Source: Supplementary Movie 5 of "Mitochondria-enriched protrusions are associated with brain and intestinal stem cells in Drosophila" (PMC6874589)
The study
The authors examine quiescent and reactivated neural stem cells in Drosophila larval brains by electron microscopy, immunostaining and live imaging, and use the microtubule-stabilizing drug Taxol to test the role of microtubules.

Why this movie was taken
It is part of the check on what the Taxol treatment does to microtubules. Larvae carrying UAS-CD8::GFP insc-gal4/UAS-EB1::EGFP were kept on 100 µM Taxol for about 2 days, and the dissected brain was imaged live in medium with Taxol. The cell is an activated neuroblast (NB) that the authors stage as prophase; untreated neuroblasts were filmed for comparison. EB1-EGFP binds microtubules, typically at growing plus ends; CD8-GFP marks membranes. Both are green fluorescent proteins and appear together in one grey-scale panel. The first frame is labelled "NB+Tx" (Tx, Taxol) and "EB1". The paper describes the nucleus as a black sphere in this view. Scale bar 3 µm; 13 frames, with no clock printed and the frame interval not given in the text available.

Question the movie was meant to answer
How does the EB1 signal in a Taxol-treated neuroblast look, and does it change over time?

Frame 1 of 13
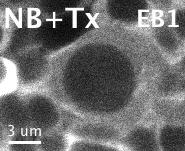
The cell is a larval brain neuroblast, a stem cell that has left quiescence and divides asymmetrically, renewing itself while budding off smaller progeny. Its large round nucleus, a little over 6 µm across, sits within EB1-containing cytoplasm, and the smaller dark-centred cells around it are probably progeny or other brain cells carrying some GFP.

In cycling neuroblasts generally, microtubules grow largely from centrosomes, and EB1 rides their growing plus ends as short moving comets. Centrosomal asters strengthen toward mitosis and then build the spindle. Taxol binds the microtubule lattice and stabilizes it. In other cells it suppresses plus-end dynamics, so EB1 loses its comets and becomes diffuse or spreads along the lattice. The movie tests whether about two days of feeding has done this here.

At this moment the nucleus still excludes EB1-EGFP sharply, so its envelope is probably a working barrier, compatible with the authors' prophase staging; chromosome condensation cannot be judged without a DNA marker. EB1 fills the cytoplasm as a grainy haze, with no aster or spindle in this plane. One faint, short streak lies beside the nuclear envelope, on the side away from the very bright neighbouring cell; it could be EB1 on microtubules or a membrane fold. The brighter straight edge of the cell could be CD8-GFP membrane, cortical EB1, or both, since they share a channel. Diffuse EB1 fits suppressed growth, but one noisy frame cannot show dynamics.

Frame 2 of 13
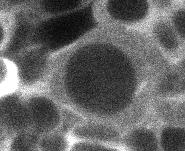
The neuroblast holds its state over this interval. Its nucleus stays round, about the same size and clear of EB1-EGFP, so the nuclear envelope is still keeping the reporter out and the cell has not visibly moved into spindle assembly. EB1 remains a grainy haze through the cytoplasm, and the straight cell edge is as bright as before, which suits stable CD8-GFP membrane or persistent cortical EB1 better than short-lived comets.

The one candidate change is in the short streak hugging the nuclear envelope, on the side away from the very bright neighbouring cell. It was already there, fainter, in frame 1 and is now clearer at the same place, so it has brightened without arriving or moving. It could be EB1 on a perinuclear microtubule bundle or near a centrosome, but a fold of membrane or a small focus shift would look similar. If it persists in place, a stabilized bundle becomes more likely; travel along the envelope would instead suggest growing ends. With an unknown frame interval, fast comets could also be missed.

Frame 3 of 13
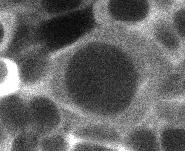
The neuroblast is still in the same state, with EB1-EGFP spread through its cytoplasm and kept out of a round, unchanged nucleus, so there is no sign of envelope breakdown or spindle assembly. The streak beside the nuclear envelope is still there, fainter and less defined, and has not clearly travelled along the envelope. That weakens the idea of a passing growing end and slightly favours a standing structure, such as a Taxol-stabilized bundle or a membrane fold. Its fading only brings it back to about its frame 1 strength, and the tissue has shifted by a small amount, so neither disassembly nor EB1 unbinding can be inferred.

The straight cell edge also persists, as expected of CD8-GFP membrane. The cytoplasmic grain reshuffles without forming spots that can be followed from one frame to the next. This fits EB1 that is mostly unbound or spread thinly along stabilized lattice, though comets faster than the unknown frame interval would leave the same impression.

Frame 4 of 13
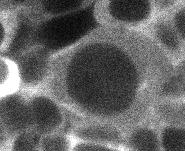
The neuroblast did not visibly change over this interval. Its nucleus stays round and clear of EB1-EGFP, so the envelope barrier still holds and no aster or spindle is forming in this plane. The cell and its neighbours moved together by a small amount, which is tissue drift and not a change in cell shape.

The patch of signal beside the nuclear envelope is present for a fourth frame at about the same place relative to the nucleus. A single growing plus end would be expected to move on or vanish, unless the frames are very closely spaced, so a standing structure gains a little more support. That could be a Taxol-stabilized bundle, a centrosome-associated pool or a membrane fold, and the shared GFP channel cannot separate these. The rest of the cytoplasmic EB1 remains diffuse with no trackable comets, as expected if Taxol has suppressed plus-end growth, though the unknown frame interval still leaves fast comets possible.

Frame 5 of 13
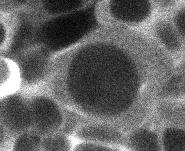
The neuroblast again holds its state: its round nucleus still excludes EB1-EGFP, and no aster or spindle is forming in this plane. Cytoplasmic EB1 remains a diffuse haze without comets that can be followed.

The patch beside the nuclear envelope persists for a fifth frame, now brighter and more compact and still at about the same place relative to the nucleus. Its outline varies, but it makes no net progress along the envelope, which again suits an anchored structure, such as a stabilized bundle or a centrosome-associated pool, better than one growing plus end. Repeated growth from a fixed site could also keep a spot in place, so persistence alone does not prove that dynamics have stopped.

The straight cell edge is crisper too. Two structures far apart in the same cell sharpened together, so a slight focus change is likelier than new EB1 or membrane arriving at both sites.

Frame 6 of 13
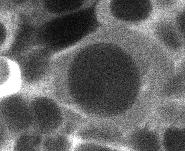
The neuroblast shows no visible change of state: its nucleus keeps its size and round outline and still excludes EB1-EGFP, so the envelope barrier holds and no aster or spindle appears in this plane. Cytoplasmic EB1 stays an even haze without comets.

The patch beside the nuclear envelope is present for a sixth frame at the same place relative to the nucleus, with no brightness change clear of the noise. Over the movie so far it has become stronger and weaker without net movement, which may reflect focus as much as EB1 loading and unloading. A fixed structure remains the better reading, though its identity is still open.

The straight cell edge has softened slightly while keeping its position. That suits lasting CD8-GFP membrane under a small focus or tissue shift, with no cortical rearrangement needed to explain it.

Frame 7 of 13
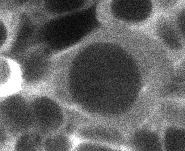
The neuroblast did not visibly change state: its nucleus remains round, the same size and clear of EB1-EGFP, and no aster or spindle appears in this plane. EB1 still fills the cytoplasm as a haze without comets that can be followed, which continues to fit suppressed plus-end growth without proving it.

The patch beside the nuclear envelope is present for a seventh frame, compact, at the same place relative to the nucleus and as strong as in frame 6. The straight cell edge has softened a little more in the same interval, so the two no longer change together, and focus alone need not explain every change in the patch. Its fixed position still suits a stabilized bundle, a centrosome-associated pool or a membrane fold, and this interval does not separate them.

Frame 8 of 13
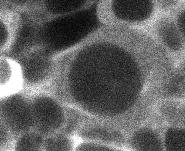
The neuroblast shows no visible change of state: its round nucleus still excludes EB1-EGFP, the cytoplasmic haze contains no comets that can be followed, and no aster or spindle appears in this plane.

The patch beside the nuclear envelope is present for an eighth frame at the same place. It has spread from a compact spot into a short streak without clearly losing strength; noise, a local tilt or modest EB1 turnover at a fixed site could all do this. The lack of net movement still argues against a single travelling plus end.

The bright line between the nucleus and the paired small cells stays continuous but has edged toward the nucleus by less than 0.1 µm relative to the rest of the tissue. It is probably CD8-GFP membrane where cells abut, sliding or tilting slightly through the plane, although a cortical microtubule bundle carrying EB1 would look similar.

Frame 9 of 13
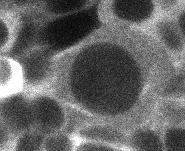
The neuroblast did not visibly change state over this interval. Its nucleus keeps its size and round outline and still excludes EB1-EGFP, so the envelope barrier holds, and no aster or spindle appears in this plane. Cytoplasmic EB1 remains a haze without comets that can be followed.

The patch beside the nuclear envelope is still a short, grainy streak at the same place, now for a ninth frame, so it has neither travelled nor disassembled. The line between the nucleus and the paired small cells has edged slightly closer to the nucleus again while keeping its strength. A whole line displaced together suggests the boundary between the cells sliding or tilting through the plane, and not EB1 comets running along it.

The straight cell edge persists, as expected of lasting CD8-GFP membrane, with no distinct cortical EB1 spot.

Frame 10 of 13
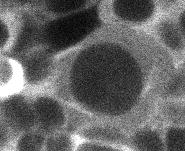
The neuroblast again shows no visible change of state. Its round nucleus still excludes EB1-EGFP, so the envelope barrier holds, and the cytoplasmic haze contains no aster, spindle or comets that can be followed. The patch beside the nuclear envelope is present for a tenth frame as a short streak at the same place, so a standing structure remains the better reading.

The straight cell edge keeps its position and brightness. A small bright speck shows where the neuroblast's cytoplasm narrows toward the very bright neighbour, but specks about as strong showed at nearly the same place in frames 2, 3 and 7. It is therefore probably part of the uneven bright signal where the cells abut, plus noise, and not a newly arrived microtubule end.

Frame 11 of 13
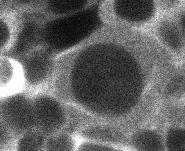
The neuroblast holds the same state over this interval. Its nucleus stays round and clear of EB1-EGFP, so the envelope barrier is intact, and the cytoplasm still shows no aster, spindle or comets that can be followed.

The small speck in the narrowing cytoplasm toward the very bright neighbour is weaker, and no displaced spot clearly continues it. As similar specks have come and gone there before, it is not evidence for a comet. The patch beside the nuclear envelope, in contrast, remains for an eleventh frame as a short streak at the same place and strength, which keeps a standing structure the better reading.

The straight cell edge has not moved or clearly changed, as expected of lasting CD8-GFP membrane, and needs no new EB1 at the cortex.

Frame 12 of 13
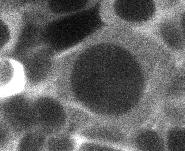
The neuroblast keeps its state: its nucleus is still round, the same size and clear of EB1-EGFP, so the envelope barrier holds, and the cytoplasm contains no aster, spindle or comets that can be followed.

The patch beside the nuclear envelope, now in its twelfth frame, has faded to about its frame 1 strength but can still be made out at the same place. EB1 release or loss of part of a microtubule bundle could do this, and so could a slight tilt carrying the patch partly out of plane. The straight cell edge keeps its contrast, so a focus change across the whole cell is not evident, and the cause stays open. The patch has recovered from a similar dip before, so this fading need not be disassembly.

The straight cell edge and the line facing the paired small cells persist, probably largely as CD8-GFP membrane. Since frame 7 that line has crept about 0.2 µm closer to the nucleus, a small slide or tilt at the cell boundary.

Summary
A cycling larval neuroblast normally grows microtubules largely from its centrosomes, with EB1 riding the growing ends as moving comets; toward mitosis the asters strengthen and build the spindle. Taxol binds the microtubule lattice and, in other cells, suppresses this growth.

No clock or interval is available, so times are frame numbers. In frames 1–12, the neuroblast kept one state. Its round nucleus, 6.3–6.5 µm across, excluded EB1-EGFP throughout, so the envelope barrier probably stayed intact. EB1 filled the cytoplasm as a grainy haze, without an aster, spindle or trackable comet in this plane. A short streak or patch beside the nuclear envelope was present from frame 1 to frame 12 at the same place. It was weakest in frames 1, 3 and 12 and strongest from frame 5 to frame 11. The cell edges persisted, as expected of CD8-GFP membrane, though the line facing the paired small cells crept about 0.2 µm toward the nucleus, mostly after frame 7. The neuroblast drifted by about 0.6 µm together with its neighbours, which is tissue movement. Frame 13 is blank.

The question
The EB1 signal in this Taxol-treated neuroblast is diffuse through the cytoplasm, absent from the nucleus and brighter along some cell borders, with no clear change in distribution over time. Frames 1, 4, 7, 9 and 12 show the same pattern. The perinuclear patch changes in strength but stays put, and nothing in the cytoplasm behaves as a traceable comet.

The paper's untreated prophase neuroblast (Supplementary Movie 3) looks very different: short EB1 streaks crowd its cytoplasm and nuclear border, and many can be followed from frame to frame, moving roughly 0.3 µm each time. The same search finds dozens of tracks there and none here, although a comet as bright as a typical untreated one would usually have been detected here. The Taxol-treated mitotic neuroblast (Supplementary Movie 6) likewise has broad, nearly static EB1 in place of the comets of its untreated counterpart (Supplementary Movie 4). The movie therefore answers the question well for one plane of one cell, and loss of growing plus ends is the likeliest reading. It is not proven: faint comets could still be hidden, CD8-GFP shares the channel, the interval may differ between movies, and each condition is one cell per stage.

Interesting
First, the neuroblast shows no centrosomal EB1 focus. Being earlier than prophase would not readily explain this, because untreated interphase neuroblasts already keep one active centrosome at the apical cortex, the second becoming active in prophase (PMC7433902). Taxol may have weakened centrosomal growth, or the centrosomes may lie out of plane; the untreated prophase cell also shows no single dominant aster in its plane. Confidence in the cause is low. Z-stacks with a centrosome marker, tubulin and phospho-histone H3 would separate these.

Second, the perinuclear patch held its place for twelve frames. It could be a stabilized bundle, a centrosome-associated pool or a membrane fold. Its persistence is fairly certain, its identity not. Imaging EB1 and membrane in different colours, then photobleaching the patch, would show what it is and whether EB1 exchanges there.

Third, one neighbouring cell carries a far brighter, crescent-shaped signal in every frame, saturated and cut by the edge of the view, so its true level and shape are unknown. It could express more reporter or be a rounded, stressed or dying cell. The difference is clear, its cause a guess. Lineage markers, a caspase stain and undrugged controls would test this.

